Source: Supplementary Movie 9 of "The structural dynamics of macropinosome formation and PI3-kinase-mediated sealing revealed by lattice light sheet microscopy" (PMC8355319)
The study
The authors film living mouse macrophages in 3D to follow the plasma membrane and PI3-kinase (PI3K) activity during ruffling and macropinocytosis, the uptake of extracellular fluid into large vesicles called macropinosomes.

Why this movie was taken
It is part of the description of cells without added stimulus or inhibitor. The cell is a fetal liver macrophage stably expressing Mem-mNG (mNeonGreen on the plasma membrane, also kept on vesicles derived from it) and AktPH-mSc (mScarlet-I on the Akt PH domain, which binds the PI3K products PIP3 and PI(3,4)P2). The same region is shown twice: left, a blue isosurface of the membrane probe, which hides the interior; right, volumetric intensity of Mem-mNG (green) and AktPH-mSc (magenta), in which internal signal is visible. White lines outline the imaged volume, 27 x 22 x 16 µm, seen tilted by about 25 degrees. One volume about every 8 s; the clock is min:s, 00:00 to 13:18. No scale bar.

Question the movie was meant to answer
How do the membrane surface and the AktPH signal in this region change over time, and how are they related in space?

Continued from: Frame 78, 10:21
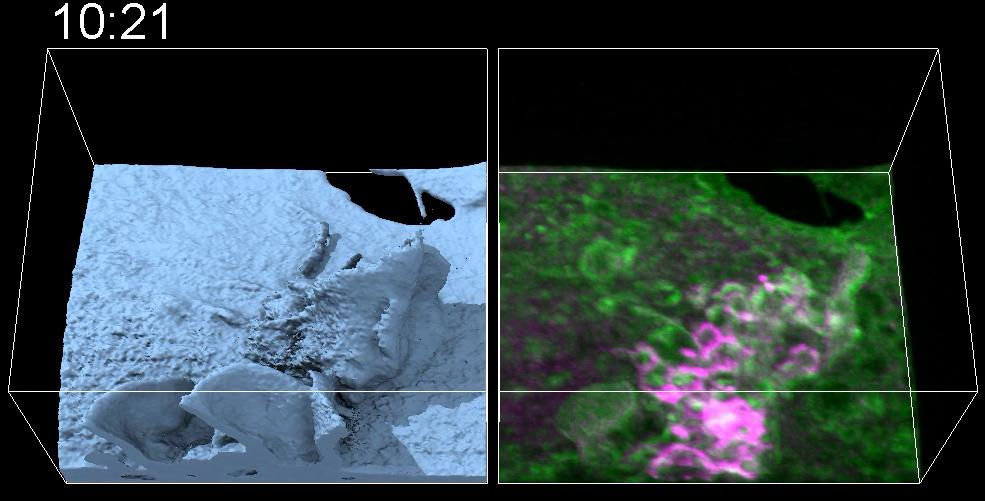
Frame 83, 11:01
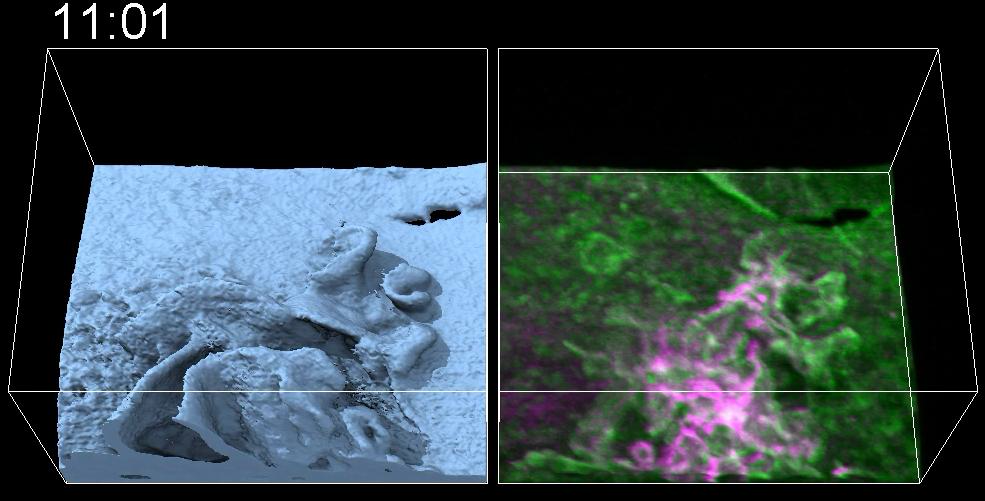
The macrophage breaks its tall side sheet into small curled cups, while PI3K signalling spreads from one mass into a wider network of folds. The sheet topples by 10:37 and buckles into rounded lobes by 10:45. By 11:01 these have curled into a scoop toward the far edge and a nearly closed, C-shaped lip. Mem-mNG outlines this lip as a ring with little AktPH, whereas AktPH brightens along the ridge joining the scoop to the hub, so neighbouring cups differ in PIP3/PI(3,4)P2.

At the front, the second veil widens, then roughens, and a small rimmed crater opens beside it by 11:01. Behind it a broad arched fold rises from 10:45, as the intense AktPH mass loosens into loops extending beneath it. At the front face these loops ring dark lumens lying below the cell surface when seen side-on, so some are probably already internal vesicles carrying PI3K product.

The AktPH-poor ring at the former flank wall persists under smooth membrane, further supporting a sealed macropinosome. At the far edge, the empty area that opened from about 01:20 narrows to a slit, leaving a Mem-mNG-bright line without clear AktPH. The cell's margin is probably spreading back, or rising back into the imaged volume, without needing much PI3K product.

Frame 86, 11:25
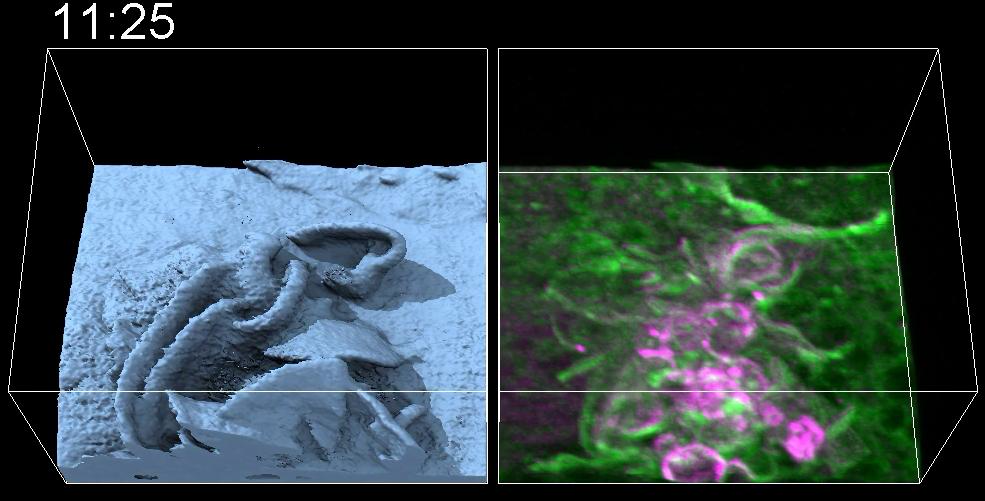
The macrophage enlarges one cup and lets a neighbour collapse, while PI3K signal resolves into rounded compartments, some of them clearly internal. The far-edge scoop deepens by 11:09, then its rim spreads into a wide open cup. AktPH goes from lining its wall to marking an inner ring, with the outer rim paler, so PI3K product is probably retained deeper in the cup. The C-shaped lip shrinks and is gone by 11:17 with no vesicle evident, so near-closure did not ensure uptake.

At the front edge, two adjoining AktPH rings with dark lumens become strong by 11:17. Seen side-on in the study's companion movie, these lumens lie wholly below the cell surface and are enclosed all round in the cut face, the most direct sign so far of internal macropinosomes coated with PIP3/PI(3,4)P2, although one section cannot exclude a connection elsewhere. The front crater disappears by 11:09, and a compact AktPH cluster brightens there, a candidate for newly enclosed membrane. Another ring forms beside the far-edge cup; its sealing is unresolved. Across the hub, long curved walls rise with little AktPH, probably driven by actin. At the far edge the empty slit closes, leaving an AktPH-poor line. The ring at the former flank wall loses its outline by 11:25, through shrinkage, movement or overlap.

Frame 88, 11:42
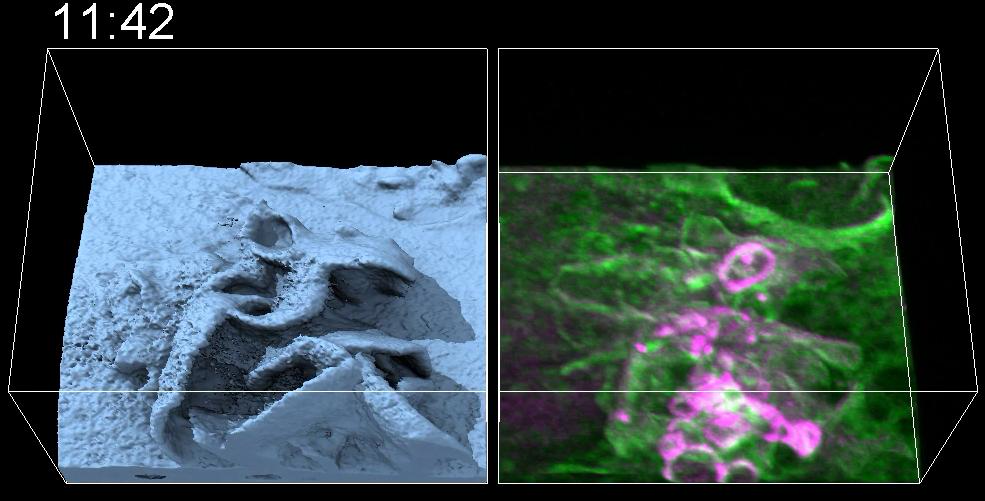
The macrophage folds its far-edge cup shut, giving the strongest view yet of a macropinosome probably forming. The wide opening disappears by 11:34 as the rim tips into an overhanging sheet, and by 11:42 a sloping roof covers the site. The inner AktPH ring sharpens as this happens, becoming an intense, complete oval around a dark lumen with small bright spots inside. PIP3/PI(3,4)P2 therefore rises on the enclosed membrane during or just after closure, while the roof above stays pale. The seal itself is unresolved, and the inner spots could be folded membrane or small vesicles. A small, AktPH-poor crater opens beside it, so it is probably a separate fold.

In the hub, the rounded compartment nearest this cup breaks into irregular clusters, weakening it as a candidate. The front AktPH rings persist with clear lumens, and the compact cluster becomes linked to the hub by a beaded band, through contact, fusion or overlap. Above, the long walls draw together and a new curled fold rises.

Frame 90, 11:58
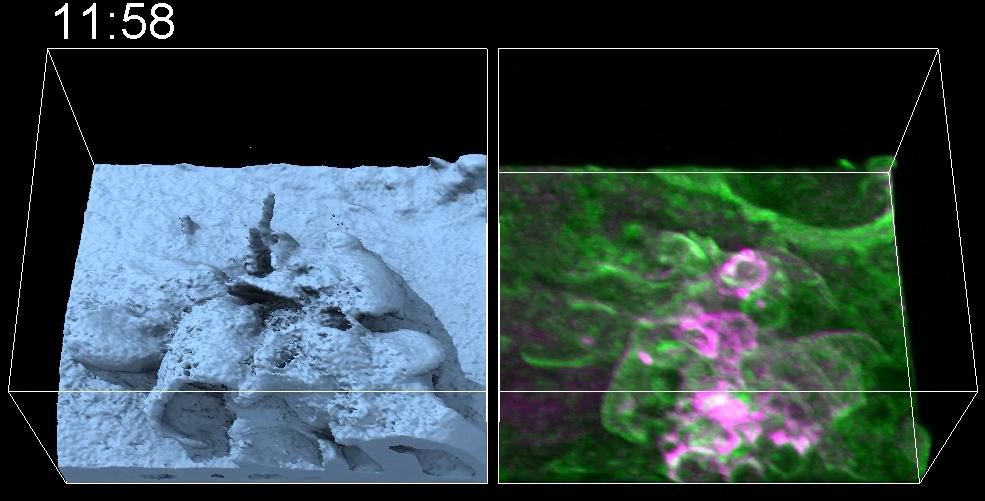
The macrophage draws its separate walls into a broad canopy over the hub, while the new far-edge macropinosome probably shrinks beneath its own roof. The AktPH oval peaks at 11:50 and is smaller and rounder by 11:58, its projected area down by about a fifth, with a thicker-looking wall and its inner spots no longer distinct. Fluid loss or a change in orientation could explain this, but its persistence as the roof is remodelled favours a sealed vesicle still carrying PIP3/PI(3,4)P2.

Across the hub, the walls meet and fold over by 11:58, covering most of the wide hollow and leaving one opening toward the front. This canopy is AktPH-poor and perforated, probably because sheets are thin or incompletely joined, so a large volume could be trapped without being sealed. On the vacuole-rich side, a side-on view in the study's companion movie shows an outer wall curling down to the surface, so that by 11:58 a large cavity is enclosed in the cut face, a possible large cup closure. Beneath the canopy, the irregular AktPH clusters resolve into adjoining rings. The internal front rings keep their AktPH while their Mem-mNG outlines brighten, so their lipid lasts at least 40 s, and the beaded band breaks up.

The small far crater splits into rod-like struts, so it collapses rather than visibly closing.

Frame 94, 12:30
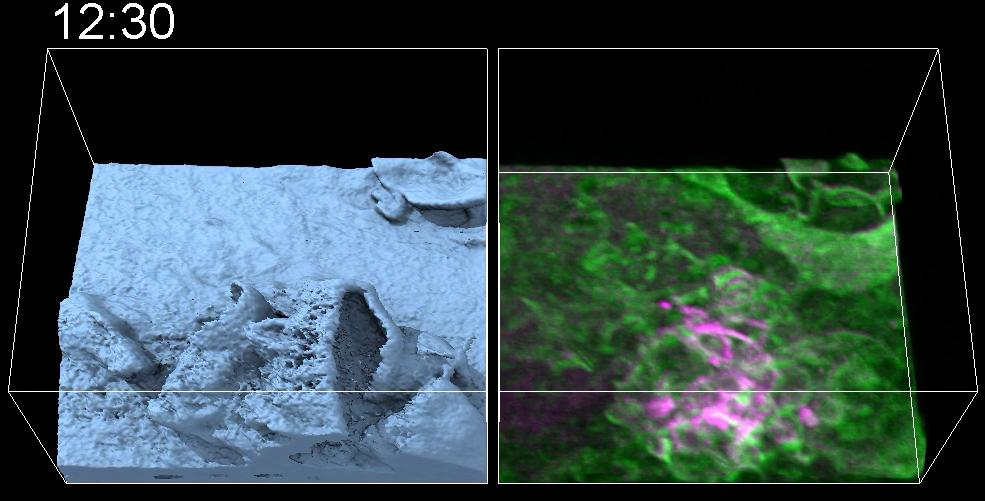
The macrophage reopens its canopy, so that fold had not yet sealed a large volume. The front opening narrows by 12:06, but by 12:14 a cleft bounded by a curved lip splits the canopy. It gapes into an arch by 12:22, then tightens into a deep, hooded slit by 12:30 as the side lobes sink. Actin turnover probably lets poorly joined sheets part and refold. The outer cavity on the vacuole-rich side, still enclosed when seen side-on at 12:22, has shrunk by then and is gone at 12:30 as its lobe sinks, so it either closed off deeper or collapsed.

AktPH weakens on the far-edge oval from 12:06, breaks up by 12:14, and leaves nested Mem-mNG outlines by 12:30, its strong signal having lasted about 50 s. The internal front-edge rings fade over the same period while Mem-mNG still marks them. Both fit PIP3/PI(3,4)P2 removal from new macropinosomes within about a minute, although the slit's tip now overlaps the oval's site, so folded membrane could mimic its outline. Hub AktPH thins into streaks and compact spots, consistent with lipid clearance or narrowing folds.

Beside the Mem-mNG-bright domain, a separate ruffle rises by 12:14 and curls into a broad, cup-like fold with little AktPH, so strong PI3K signal is not visibly required for this shaping.

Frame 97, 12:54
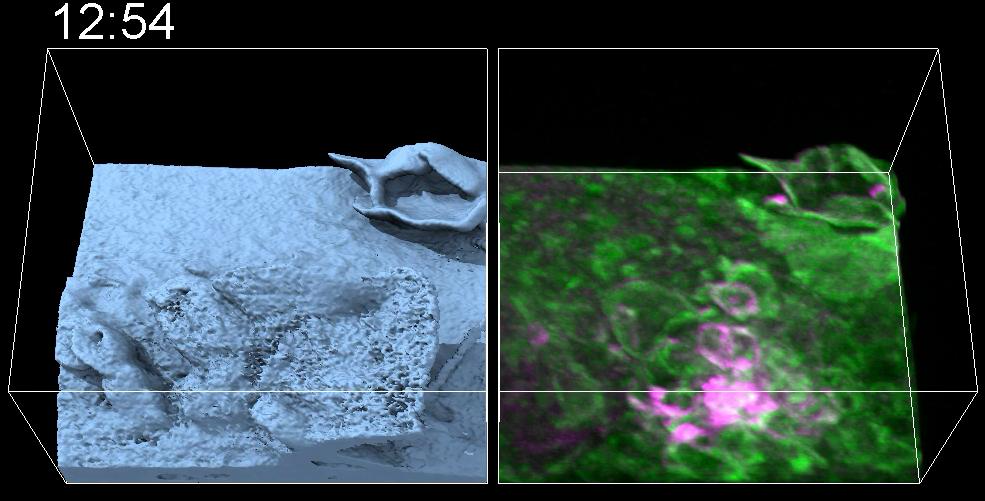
The macrophage drops one side of the hooded slit, leaving an overhanging sheet, and raises a second, better-defined cup at the far edge. By 12:38 the slit's outer lip has sunk away and its inner wall stands as a free edge, so this slit opens out and does not close as a cup. The wall then leans outward into a broad perforated sheet over the hub by 12:54. Seen side-on in the study's companion movie, the large space beneath the sheet is open along its outer side; only a small cavity at its base stays enclosed in the cut face, and it narrows by 12:54.

Under this sheet AktPH gathers from streaks into an intense mass, and two rings sharpen between hub and far edge. One lies at the site of the fading oval, where a Mem-mNG ring has stayed in place throughout and now encloses an AktPH-positive inner ring. A persisting macropinosome that regains some PIP3/PI(3,4)P2 would explain this, but so would a new fold or vesicle at the same site.

Beside the Mem-mNG-bright domain, the cup's wall rises into a continuous rim by 12:46 and arches inward by 12:54, still open. Most of the rim is AktPH-poor, but compact AktPH spots persist from 12:38 at its two ends, one near where the lips meet. PI3K signalling there is probably local, perhaps at sharp folds, rather than absent.

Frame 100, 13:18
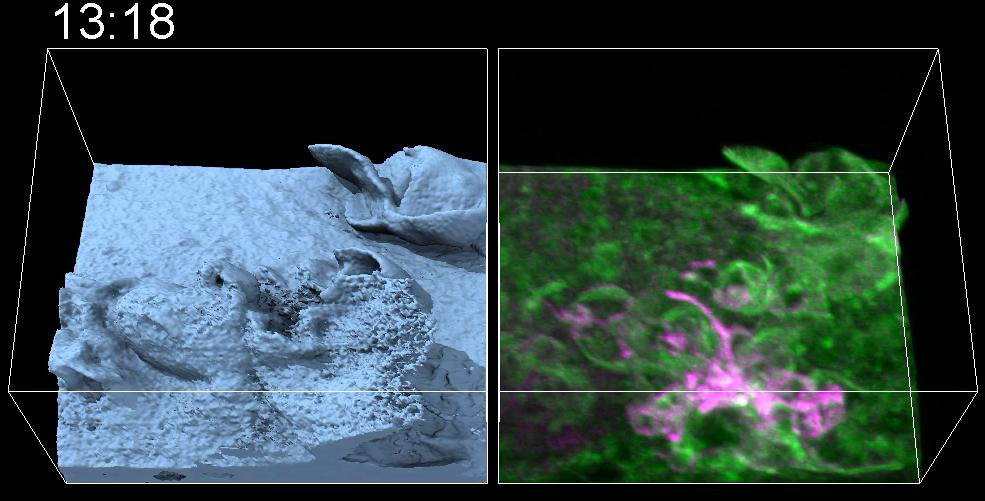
The macrophage folds its far-edge cup nearly shut while PI3K signalling stays concentrated in the hub. Beside the Mem-mNG-bright domain, the rear wall rolls over the cup's mouth, leaving a slit by 13:10 and no obvious opening by 13:18, as an outer flap broadens. AktPH spots at the cup's ends fade by 13:10, and no AktPH-lined compartment follows. This narrowing therefore needs no strong, sustained PIP3/PI(3,4)P2 signal, although sealing is unresolved.

The hub's perforated sheet lifts on its outer side: seen side-on, the overhang swings up into a steep blade by 13:10, so the space beneath it was never enclosed. On its inner side a lipped cup opens by 13:10 and becomes a ragged hollow by 13:18. An AktPH-rich curved line appears with this opening, probably a fold edge or wall, while the intense mass spreads into loops. The two AktPH rings diverge: the one nearer the hub breaks up, whereas the one at the old oval's site persists but pales, fitting a vesicle losing PI3K product.

The movie ends mid-burst: AktPH often accompanies ruffles and enclosed rings, but its timing varies, and some cups show little.

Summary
Without added stimulus, this macrophage ruffles in local bursts, probably by actin pushing the membrane into sheets. Some sheets curl into cups, and PI3K products (PIP3/PI(3,4)P2) mark many of these membranes for about one to two minutes. An edge ruffle subsides by 01:44 and a far-edge fold follows (02:17–03:29). A central cup rises at 04:42 and folds down at 05:06; intense AktPH then appears at its site beneath a new fold (05:30–05:55), so it is probably the first macropinosome filmed. From then on, separate ruffles join into an AktPH-rich hub with tall marginal veils (07:07–08:04). The veils fold and collapse repeatedly, while rings appear beneath them. Rings under the flank wall appear by 08:12, two seem to merge by 09:24, and they lose AktPH by 09:49 while a Mem-mNG ring stays under flattening membrane (to 11:17), so they are probably sealed macropinosomes. Front-edge rings (11:17–12:06) lie below the surface when seen side-on. A far-edge cup folds over at 11:34–11:42 around an AktPH ring that is strong for about 50 s. Many other folds collapse or reopen, including a canopy at 12:14. The burst is still active at 13:18.

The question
The movie answers this partly. The surface changes from mostly smooth to a persistent complex of ruffles, and strong AktPH largely follows that complex, mainly in its hub, at fold bases and on inner rings, while outer rims and veils are often paler (07:07, 08:04, 11:25). Timing varies. AktPH comes just after the membrane rises in the 02:17 ruffle, but after folding in at the central cup (05:30) and at a small far-edge ring (Mem-mNG by 09:00, AktPH at 09:08), and around closure at 11:42. It is weak in the cup narrowing by 13:18. AktPH beneath smooth or roofed membrane is therefore often probably vesicle signal. Projection, one volume every 8 s and an isosurface that hides the interior leave the moment of sealing unresolved; the small offset between channels also makes thin AktPH edges unreliable.

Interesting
First, strong AktPH often follows folding-in instead of leading it (05:30, 09:08, 11:42). PI3K product may build up on enclosed membrane, whereas in growth-factor-stimulated macrophages PIP3 is reported to rise in cups before they seal (PMC6304739). I am fairly sure of the order at 09:08, less so that each site is sealed. A fluid dye quenched from outside, filmed with AktPH, would show whether sealing comes first.

Second, the last far-edge cup folds nearly shut with only brief AktPH spots at its ends (12:38–13:18). Cup shaping may need little sustained PI3K product, as a PI3K inhibitor blocks cup closure but not the closing of ruffles into cups in macrophages (PMC4310286). I am moderately sure of the weak signal, but unsure that the cup seals. A fluid dye and a PI3K inhibitor would test this.

Third, new ruffles arise repeatedly inside or beside existing folds, and the burst lasts more than seven minutes after a quieter start. This suggests local PI3K-actin feedback, perhaps with membrane reuse. I am confident of the clustering, but not of its cause. Local optogenetic PI3K activation with an actin reporter could test it.

